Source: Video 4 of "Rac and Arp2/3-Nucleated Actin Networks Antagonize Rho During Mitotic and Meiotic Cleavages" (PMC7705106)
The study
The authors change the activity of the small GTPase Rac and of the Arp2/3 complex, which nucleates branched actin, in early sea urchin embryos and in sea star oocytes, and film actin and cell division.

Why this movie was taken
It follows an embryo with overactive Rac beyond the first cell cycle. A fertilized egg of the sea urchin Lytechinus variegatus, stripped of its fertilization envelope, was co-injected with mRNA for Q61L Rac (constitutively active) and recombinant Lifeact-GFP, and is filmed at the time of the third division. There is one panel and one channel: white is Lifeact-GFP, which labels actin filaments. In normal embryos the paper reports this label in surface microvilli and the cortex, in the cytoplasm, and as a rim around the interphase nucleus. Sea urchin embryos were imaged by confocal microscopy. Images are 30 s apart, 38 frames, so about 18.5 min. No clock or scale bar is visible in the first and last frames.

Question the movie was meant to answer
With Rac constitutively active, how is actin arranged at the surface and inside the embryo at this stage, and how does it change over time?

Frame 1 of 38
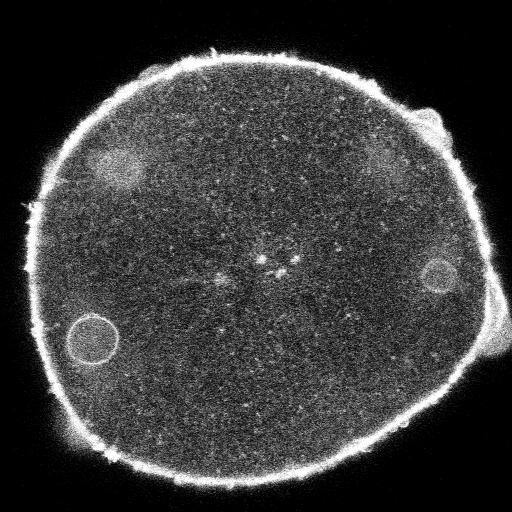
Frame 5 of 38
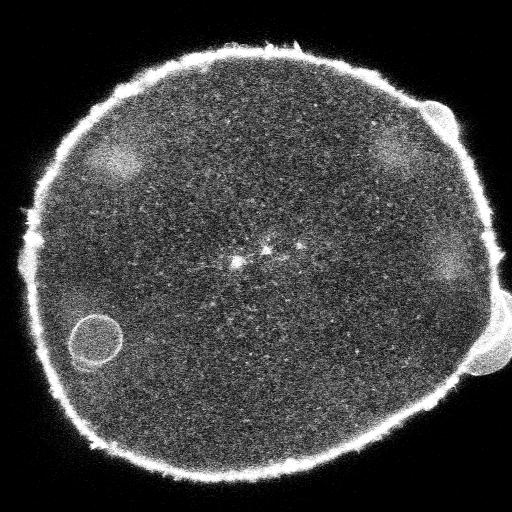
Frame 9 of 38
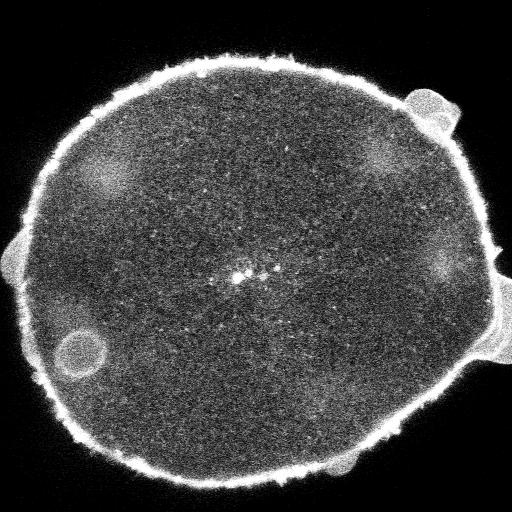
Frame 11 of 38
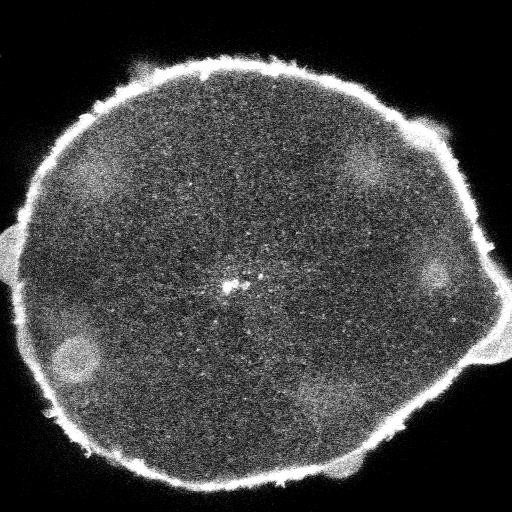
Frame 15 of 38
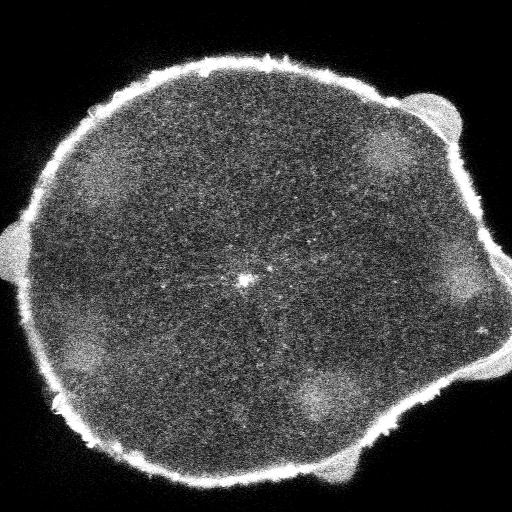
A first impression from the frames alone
Actin foci gather at the centre, away from the peripheral patches, then stall as one main spot with a separate companion. Seen: a row of foci shortens and condenses over about frames 1-15. The main spot and a small companion then keep their spacing until about frame 26. Faint lines of puncta radiate from the main spot. Inference: if the peripheral patches are centrosomes, minus-end-directed dynein should carry foci outward to them, so central gathering argues against simple dynein transport, which my summary allowed. Alternatives are plus-end-directed transport into aster overlap, an actomyosin network contracting to the centre, or a non-centrosomal organizer such as merged midbody or midzone remnants of failed cleavages. The stall suggests convergence is not simple aggregation.

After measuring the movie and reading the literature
Central actin spots merge, then stop near mitosis
In the one multinucleate sea urchin embryo filmed with overactive Rac, three of four central actin spots merge and a fourth approaches and then halts, at about the time a nuclear envelope in view breaks down; the cause is untested.

This rests on one embryo in one optical plane, without a microtubule label or inhibitor, so no mechanism is tested. The observation itself is real.

Four actin foci lie in a row near the centre of undivided cytoplasm with peripheral nuclei. Over 6.5 min the outer pair closes from 78 to 29 px, inward in 13 of 13 steps. Two foci merge with the leftmost. The outermost never arrives; it is the "companion", staying 24-29 px away until frame 26.

Cytoplasm streams strongly, so each focus was measured against nearby texture. Early on, the left focus moves right at about 3 px/frame and the far one left at about 2. After frame 15 neither moves detectably relative to the cytoplasm, which carries the left focus about 92 px over frames 12-21. The stall is loss of relative movement. Its break is at frame 13 (bootstrap 12-14). The lower-left nucleus loses its rim over frames 10-12. A second nucleus left the plane too early to date, although it shows a similar bright disc at frames 12-14. The link to mitotic entry is therefore one coincidence.

Uniform contraction is unlikely. Over frames 1-7 one gap shrinks 56% and another 5%, and texture beyond 40 px does not converge, by a measurement that recovers an imposed 1% strain. Texture close to the foci does appear to converge, so local contraction remains open. Signal is not conserved, so turnover or depth changes also contribute.

The first reader's argument is partly supported. Movement is away from peripheral patches, against simple outward dynein transport if those are centrosomes, but central minus ends cannot be excluded. "More than simple aggregation" is supported to this extent: foci move directionally and then stop. Estimated peak closing of about 3 um/min assumes a 110 um embryo and is slow for motor runs. I slightly favour track-based gathering (40%) over short-range contraction (30%).

Merging is seen in none of five other embryos (three movies), all first cycle and so not matched. In S3, around telophase, one Q61L embryo has more cytoplasmic puncta than one WT and one Q61L/F37A embryo, a gap that narrows later.

The paper cites this movie for surface protrusions. No passage found and none of Figures 1-3 or S1 shows the foci. The nearest result is frog extract, where F-actin puncta move to plus-end-in aster centres. What is left as new is an intact multinucleate embryo and a stop near envelope breakdown. Decisive tests: z-stacks with EB1 and tubulin in several such embryos, and myosin, kinesin and Arp2/3 inhibition.

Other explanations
1. Uniform bulk contraction (10%). Against: unequal pair shortening; texture over 40 px from foci shows no net convergence in frames 1-14 (divergence -0.0013 +/- 0.0014 per frame) while the row shortens about 6% per frame. The measurement recovers an imposed 1% strain as -0.0156, expected -0.020. For: texture convergence of -0.017 to -0.020 around the cluster when near-focus tiles are included, and a small far-field value in frames 15-25, -0.0038 +/- 0.0015, the wrong time for this rival.
2. Short-range contraction or coalescence of actin linking foci (30%). For: slow speed, nearest-first merging, near-focus inflow. Not tested.
3. Out-of-plane or tilt effects as main cause (10%). For: unconserved signal, changing A-D angle, single plane. Against: 13 of 13 steps inward, visible merging, order kept.
4. Merged midbody/midzone remnants (5%). For: location. Against: C3-blocked S2 has no puncta in frames 33-65, but that is one failed cycle without active Rac.
5. Dynein: carriage outward to peripheral centrosomes has the wrong direction; a central minus-end organizer is not excluded (5%).
Identity of the foci is a separate question: injection debris or pinocytic vesicles bearing actin remain possible. S3 Q61L has a one-sided clump from frame 30; no membrane marker.

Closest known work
PMC12516129 (opened) is nearest: centrosome-free asters in interphase frog egg extract, most growing plus ends toward the centre; distal F-actin moves to the centre, puncta in some cases along microtubule bundles (4 samples, 2 experiments); aster centres fuse. Left as new: the gathering of discrete foci in an intact multinucleate embryo with active Rac, and a stop near envelope breakdown. Not shown here: microtubules or their polarity.
PMC7173961 (opened): contracting actomyosin droplets gather an aggregate; flow proportional to distance, about 3-fold slower in interphase extract. Here shortening is non-uniform and movement stops near M-phase entry.
PMC13640693 (opened; preprint) and PMC7759381 (opened): actin is depleted between asters and bulk cytoplasm moves away from the midplane; some flow runs along or into it. Here foci gather between nuclei.
PMC3630083 (opened, early passages): zebrafish germ plasm and cortical actin aggregate with Birc5b at astral microtubule tips.

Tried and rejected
Raw-coordinate motion: cytoplasm streams up to about 15 px/frame, so distances and bulk-relative velocities were used. Whole-cytoplasm inflow: apparent in checks, lost when tiles within 40 px of foci were removed. Second nucleus as an independent clock: rim out of plane, cannot date breakdown. A special held spacing: spacing wanders and both foci are near rest relative to cytoplasm. Exponential fit: plateau 19 px, below the observed mean of about 26. Puncta flow in S3 Q61L: too few valid tiles. Patch tracking after about frame 15 is unreliable. Frame 38 displacement does not affect frames 1-27.

